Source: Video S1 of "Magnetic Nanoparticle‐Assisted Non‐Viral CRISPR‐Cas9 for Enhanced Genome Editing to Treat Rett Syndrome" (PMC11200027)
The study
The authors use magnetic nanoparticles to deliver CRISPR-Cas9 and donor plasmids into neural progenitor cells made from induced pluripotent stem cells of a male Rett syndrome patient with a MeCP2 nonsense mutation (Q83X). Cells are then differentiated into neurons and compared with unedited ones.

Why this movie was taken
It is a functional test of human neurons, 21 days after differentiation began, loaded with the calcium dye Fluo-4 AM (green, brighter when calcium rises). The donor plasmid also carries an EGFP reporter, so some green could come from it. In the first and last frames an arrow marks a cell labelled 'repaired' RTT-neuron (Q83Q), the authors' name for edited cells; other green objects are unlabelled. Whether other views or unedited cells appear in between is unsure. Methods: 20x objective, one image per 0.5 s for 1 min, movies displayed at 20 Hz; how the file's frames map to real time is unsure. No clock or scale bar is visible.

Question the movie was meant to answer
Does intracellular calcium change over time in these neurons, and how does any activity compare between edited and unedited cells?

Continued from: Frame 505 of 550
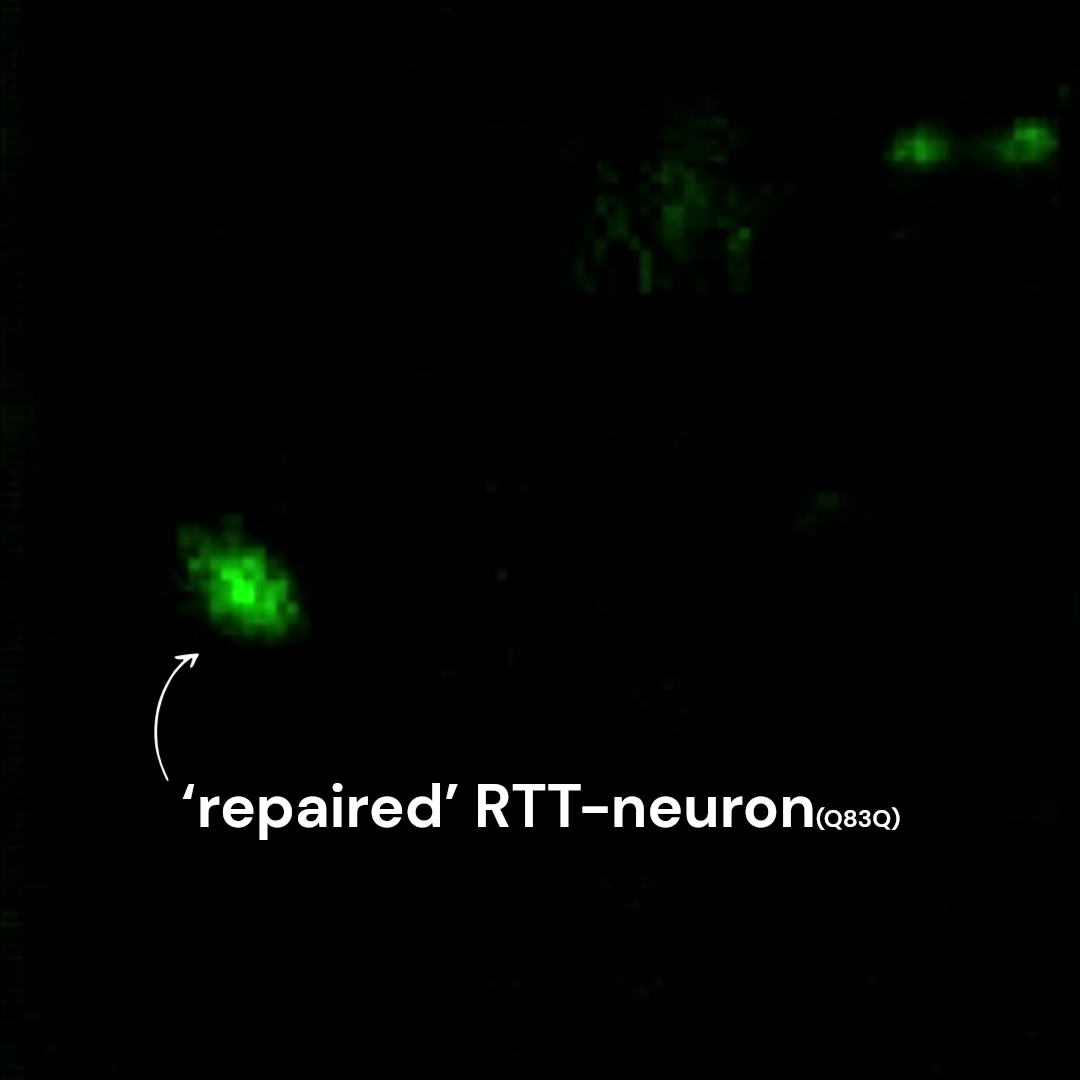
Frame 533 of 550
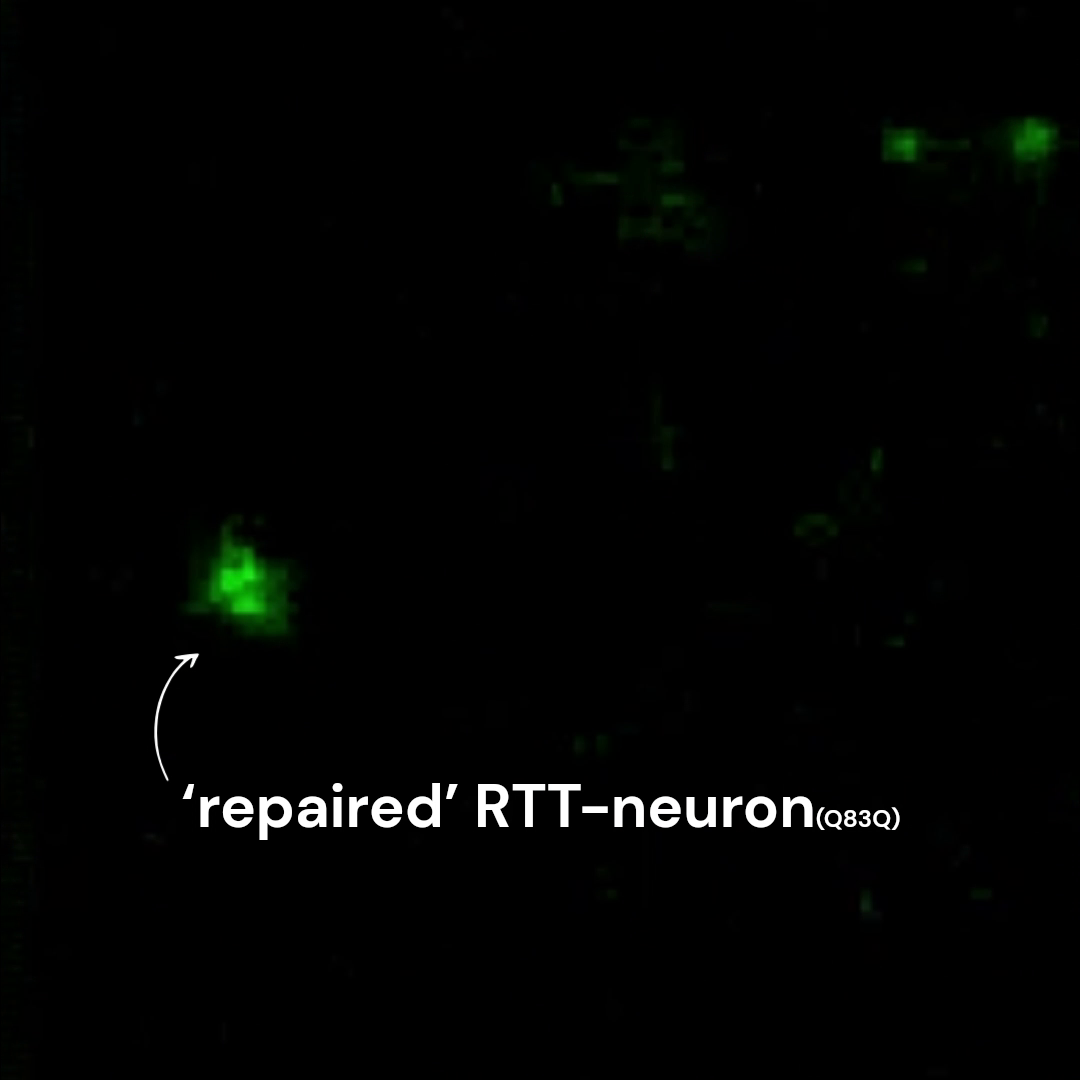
The 'repaired' neuron completes its fourth calcium rise and has cleared roughly a third of it, so the last note's rise was not flicker. Its soma remains clearly bright, but the near-saturated core weakens gradually from soon after the peak and the lit area is smaller by the end. As in the earlier events, a fast rise gives way to a slower fall at much the same pace, probably because entry or store release has slowed while pumps, exchangers and endoplasmic reticulum uptake continue to work against calcium held by buffers and Fluo-4.

If the file spans the minute once, this decline covers about 3 s and only about 2 s remain, so full recovery from this event is unlikely to be seen. The compact bodies and the diffuse patch only flicker, so neither follows the soma. The repeated events show that this labelled cell handles calcium dynamically, but not that editing improved it.

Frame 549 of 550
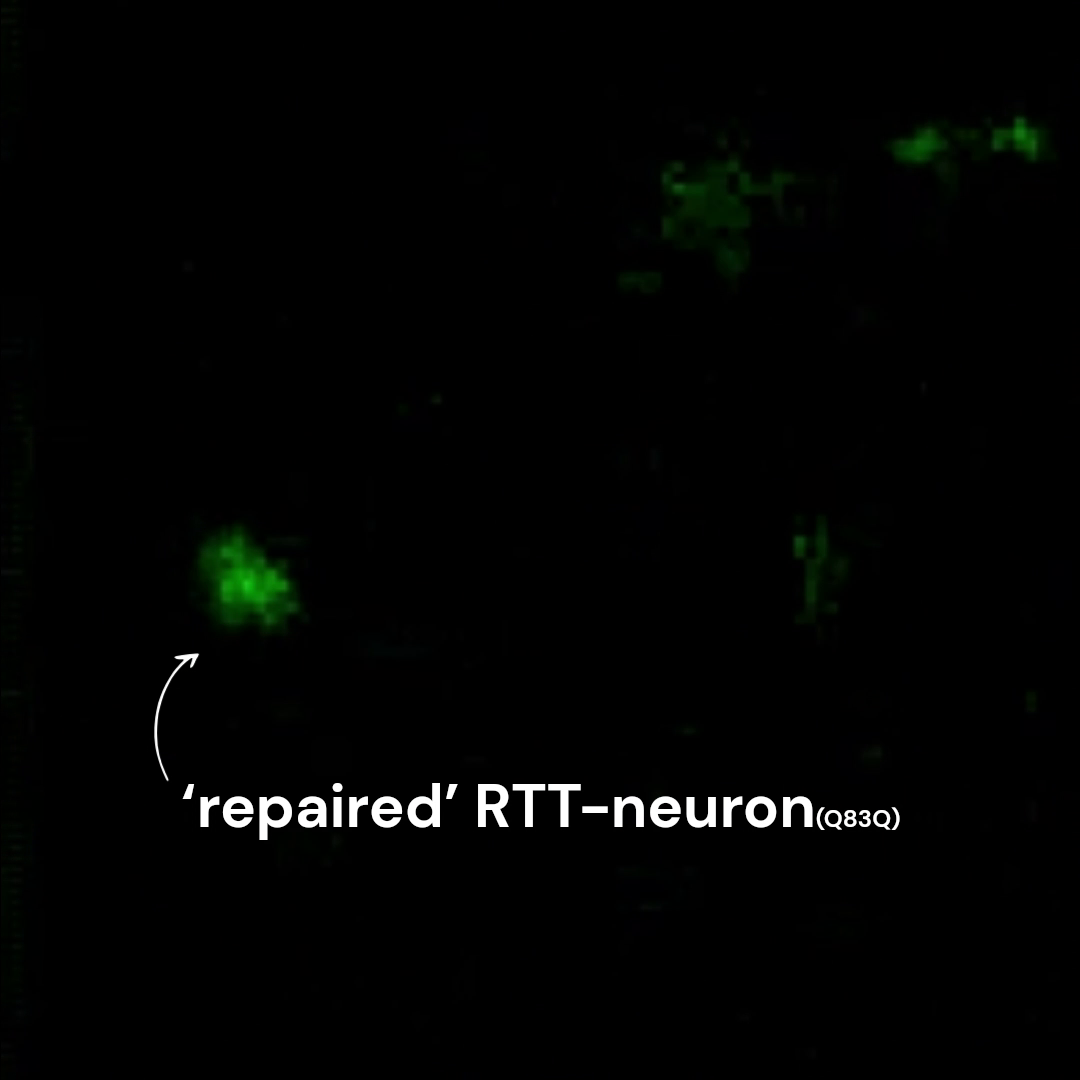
The 'repaired' neuron is still clearing its fourth calcium load when the recording ends. Its soma dims and loses most of the bright core, but a little under half of the rise remains above the low level seen before it. A brief dip and rebound partway through is no larger than the usual flicker, so it does not count as renewed firing. Entry or store release has waned, and pumps and exchangers are removing calcium that buffers and Fluo-4 hand back gradually.

The compact bodies and diffuse patch only flicker, with no matching decline over this interval.

Over the whole movie, this one labelled neuron shows four calcium events that rise within a few frames and fall slowly at nearly the same rate each time, at uneven intervals, after an opening decline that is probably the tail of an earlier event. Brief inputs, such as short bursts of firing or store release, followed by one common clearance process fit this best, though no electrical recording confirms firing. The compact bodies lose over a third of their brightness across the movie, so slow bleaching or dye loss is probably present, but it is too gradual to produce these events. Intracellular calcium clearly changes in this cell. Whether editing changed its activity cannot be judged, because no identified unedited neuron appears.

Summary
The arrowed neuron, grown from a Rett patient's cells and labelled 'repaired', repeatedly raises and clears its intracellular calcium. Calcium probably enters through voltage-gated channels during brief bursts of firing, with synaptic receptors or internal stores possibly contributing or even dominating. Pumps, sodium-calcium exchange and endoplasmic reticulum uptake then remove it, while buffers, including Fluo-4, slow the fall.

The soma signal halves by about frame 43, probably the tail of an event that began before the recording. It then rises abruptly from frames 68, 122, 331 and 501, reaching its peak within about five frames each time. If the file covers the one-minute recording once, these are about 7, 13, 36 and 55 s; but all 550 frames carry fresh images, which does not fit one image per 0.5 s for a minute, and at 0.5 s per frame every time would be about 4.6 times longer. Each event is at its peak only briefly before a smooth fall begins. The second rise starts with a little under half of the first still uncleared, and fades by about frame 267 into a quiet period. The third is nearly cleared by frame 441. The fourth has a little under half left at frame 549. The unlabelled compact bodies and diffuse patch flicker without following the soma. The compact bodies also fade by over a third across the movie, so slow bleaching or dye loss is likely, but it cannot make the rises or the much faster falls.

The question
The movie answers it partly. Calcium clearly changes over time in the one labelled cell. Frames 68–120, 122–267, 331–441 and 501–549 show fast rises and slow declines, and the low level before each of the first, third and fourth rises is nearly the same. Stable EGFP could add background but could not produce these repeated rises and falls.

The comparison between edited and unedited neurons is not answered. The view stays the same throughout and contains no identified unedited cell, and the quiet unlabelled objects cannot serve as controls. One active cell cannot show that editing restored or improved activity, and the movie does not itself confirm the cell's genotype.

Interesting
1. The events fall at nearly the same rate, with a time constant of about 45 frames (about 5 s on the one-minute clock), whether they start from rest or on top of an earlier load. This suggests brief inputs followed by one common clearance process rather than prolonged firing. The shared rate is fairly certain, its cause is not: slow pumps, dye buffering or mitochondria could set it. The trigger need not be spikes. In other work, differentiating human midbrain stem cells show spontaneous transients that become rarer without external calcium or filled stores (PMC5671755), slow store-driven events in striatal neurons and astrocytes persist when action potentials are blocked (PMC3893197), and Fluo-4 loading itself can induce slow calcium spikes in suprachiasmatic neurons (PMC2835761). Patch recording with imaging, tetrodotoxin, store blockers, lower dye loading or a protein sensor, and later neuronal staining would separate these.

2. Events come at uneven gaps, about 6, 23 and 19 s on the same clock, with the second rise building on an uncleared first. This could reflect irregular synaptic drive or intrinsic bursting with variable recovery. Confidence is low with four events. Longer recordings with and without glutamate-receptor blockers would test it.

3. The other bright objects do not follow the neuron, even when the four rises are averaged. They could be unconnected, silent, dying or dominated by EGFP. The lack of visible matching transients is fairly certain, but dim responses may be lost to the black background level and compression. Raw data, a red calcium dye, viability staining, genotyping and potassium or glutamate stimulation would distinguish these.

